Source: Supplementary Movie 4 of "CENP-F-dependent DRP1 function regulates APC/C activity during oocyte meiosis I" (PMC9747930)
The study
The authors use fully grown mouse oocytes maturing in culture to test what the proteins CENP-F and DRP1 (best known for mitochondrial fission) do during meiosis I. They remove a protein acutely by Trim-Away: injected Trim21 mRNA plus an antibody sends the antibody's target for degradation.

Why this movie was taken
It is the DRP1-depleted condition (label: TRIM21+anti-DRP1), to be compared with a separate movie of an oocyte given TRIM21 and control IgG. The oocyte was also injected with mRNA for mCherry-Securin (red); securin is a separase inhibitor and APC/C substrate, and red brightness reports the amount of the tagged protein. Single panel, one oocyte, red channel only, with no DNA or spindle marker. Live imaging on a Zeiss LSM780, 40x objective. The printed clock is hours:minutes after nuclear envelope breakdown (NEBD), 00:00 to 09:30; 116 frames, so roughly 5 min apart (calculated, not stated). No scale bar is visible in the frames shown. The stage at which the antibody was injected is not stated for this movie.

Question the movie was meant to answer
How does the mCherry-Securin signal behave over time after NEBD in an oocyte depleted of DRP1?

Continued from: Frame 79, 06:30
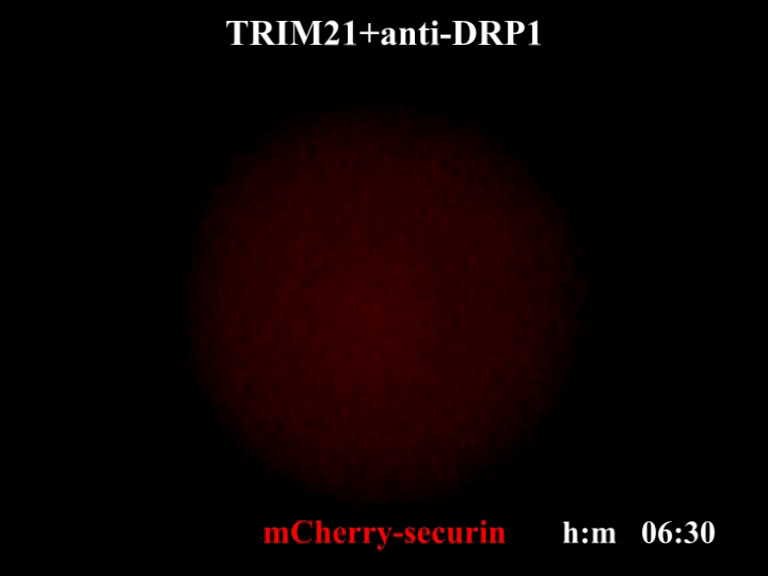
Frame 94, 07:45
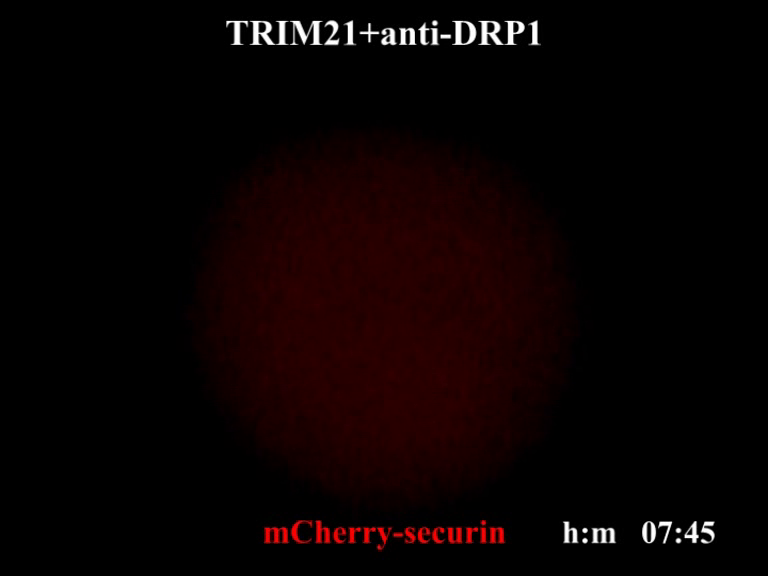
The oocyte has cleared much of its remaining securin and has now nearly stopped losing it. mCherry-Securin slips a little by 06:45, falls again by 07:00, and reaches its lowest level, a little over a quarter of the peak, at about 07:15. The rest of the cytoplasm becomes flat, but the compact brighter patch does not simply vanish. It is sharpest by 06:45, off centre, and from 07:00 a fainter, broader patch lies nearer the cell edge on the same side. That would fit a spindle-associated securin pool moving toward the cortex while it shrinks, as the spindle does before the first polar body forms in normal mouse oocytes. Without a spindle marker this is only probable, and the whole cell also shifts and its outline draws in slightly, so rotation or focus change could contribute.

The slowing probably means that little reporter is left to destroy, with continuing translation offsetting APC/C-Cdc20 activity. Autofluorescence may also make up part of the floor, so residual securin cannot be measured here.

Separase is probably losing most of its restraint by the reporter, but endogenous securin and cyclin B1–CDK1 are unseen. The oocyte shows no polar body in view. DRP1 depletion has not prevented extensive securin loss. The matching TRIM21+IgG oocyte begins its own steep fall only at about 07:30, as this one has already reached its floor.

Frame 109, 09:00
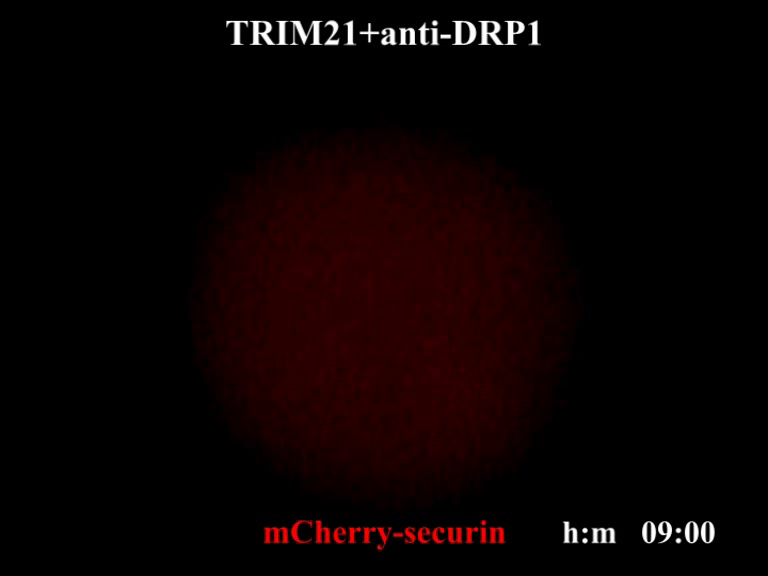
The oocyte holds securin near its floor and may be starting, very slowly, to make it again. From 07:45 to 09:00 mCherry-Securin creeps up by slightly under a tenth, in small steps with little reversal. Bleaching cannot raise a signal, so translation is probably again slightly ahead of destruction, as expected if APC/C activity falls on entry to meiosis II; a slow focus change could give part of it. The matching TRIM21+IgG oocyte also brightens slowly after its own floor, so a small return is not peculiar to DRP1 depletion.

A faint compact patch stays off centre, toward the same side of the cell as at 07:45. It is probably residual or new securin near a spindle close to the cortex, but nothing here marks the spindle.

The oocyte remains round, with no polar body in view. That is not evidence of failed division: no polar body shows in the IgG oocyte's securin channel either, and one could lie out of the focal plane. DRP1 depletion has not prevented deep reporter loss.

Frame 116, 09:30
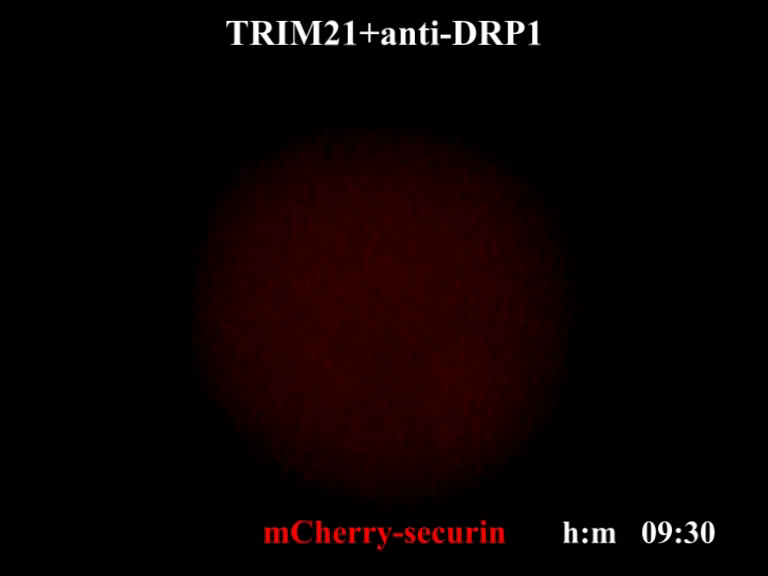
The oocyte ends the recording with securin still low but creeping up: from 09:00 to 09:30 mCherry-Securin gains a few per cent more, and it stands about 12% above its 07:15 minimum. Slow re-synthesis after APC/C activity has eased probably accounts for this, as in the TRIM21+IgG oocyte, though focus could contribute.

Over the whole movie, securin accumulates until about five hours after NEBD, falls mainly between 05:15 and 07:00 to little over a quarter of its peak, and then stays low. This shape fits APC/C-Cdc20 activation without DRP1. My earlier notes asked mostly whether DRP1 loss blocks securin destruction; against the IgG oocyte, which turns at about 06:45 and reaches its floor at about 08:30, the fall comes roughly 1.5 to 2 hours earlier here. That fits DRP1 normally helping to restrain APC/C, directly or through the speed of spindle assembly, but two oocytes cannot establish it.

The oocyte shows no polar body in view, although a companion DRP1-depleted oocyte carrying the cyclin B1 reporter extrudes one by about 06:00–06:30. Without chromosomes visible, cohesin cleavage and homologue separation remain unknown.

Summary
During meiosis I, securin and cyclin B1–CDK1 restrain separase until APC/C-Cdc20 marks securin and cyclin B1 for destruction. Separase can then cut arm cohesin and let homologues part. Reporter brightness follows the balance between translation of injected mRNA and proteolysis.

In this DRP1-depleted oocyte, mCherry-Securin is faint at NEBD, at about 40% of its later peak, and accumulates steadily to a maximum around 04:45–05:00. It turns down by 05:15, passes half of the peak at about 06:00 and reaches a floor of a little over a quarter by 07:15. The drops are cell-wide, one per imaging interval of about 15 minutes. Bleaching alone is an unlikely cause after hours of rise, so APC/C-driven proteolysis probably overtook synthesis for about two hours. The floor lies below the 00:00 level, so nearly all the accumulated reporter was removed. From 07:15 to 09:30 the signal creeps up by about 12%. The oocyte shows no polar body in view. Chromosomes, spindle, endogenous securin, cyclin B1 and the extent of DRP1 depletion were not visible, so neither checkpoint state nor homologue separation can be judged.

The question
The movie clearly answers the descriptive question for one oocyte: with the anti-DRP1 treatment, securin accumulates, is extensively lost and recovers only slightly. The frames at 00:00 and 01:45 show the rise, 05:30 a still large pool just after the turn, 06:15 deep loss, and 09:30 the lasting low level.

The TRIM21+IgG companion movie adds timing. That oocyte accumulates securin until about 06:30–06:45, falls steeply from about 07:30 and reaches its floor at about 08:30, also near a third of its peak. The fall is therefore about 1.5 to 2 hours earlier in the DRP1-depleted oocyte, with a broadly similar shape. In the companion cyclin B1 movies the order is the same: the DRP1-depleted oocyte loses cyclin B1 after about 04:30 and the IgG oocyte after about 06:00. Provided depletion worked, this argues that DRP1 is not required for securin destruction and may help delay APC/C activation. One oocyte per condition and reporter is shown, so the size and reliability of the advance need the full data set. Nothing here shows whether DRP1 acts on APC/C directly, on the checkpoint or on spindle assembly.

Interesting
1. A compact securin patch stands out by 06:30–06:45 and then lies, fainter, nearer the cell edge until the end. It is probably securin on a spindle moving toward the cortex, since securin is enriched on the meiosis I spindle in other mouse oocytes (PMC8358270). Confidence is moderate that the patch is real and low for its identity, because the cell also shifts. A tubulin or histone marker would test it.

2. Securin begins a slow return after 07:15. The IgG oocyte does the same after its own floor, so it probably reflects APC/C easing as meiosis II begins. Confidence is low to moderate, because the gain is small and focus may contribute. A proteasome inhibitor at the floor would show how much synthesis is being hidden, and a non-degradable securin would control for mRNA supply.

3. No polar body is seen, but this probably says little about division. None appears in the IgG oocyte's securin movie either, whereas in the cyclin B1 movies polar bodies appear in the DRP1-depleted oocyte by about 06:00–06:30 and in the IgG oocyte by about 08:30–10:00. The outline here also becomes about 10% narrower than at 00:00, more than dimming explains. Focus drift is the likeliest cause; an out-of-plane polar body or volume loss is possible. A membrane marker with full z-stacks would distinguish them.

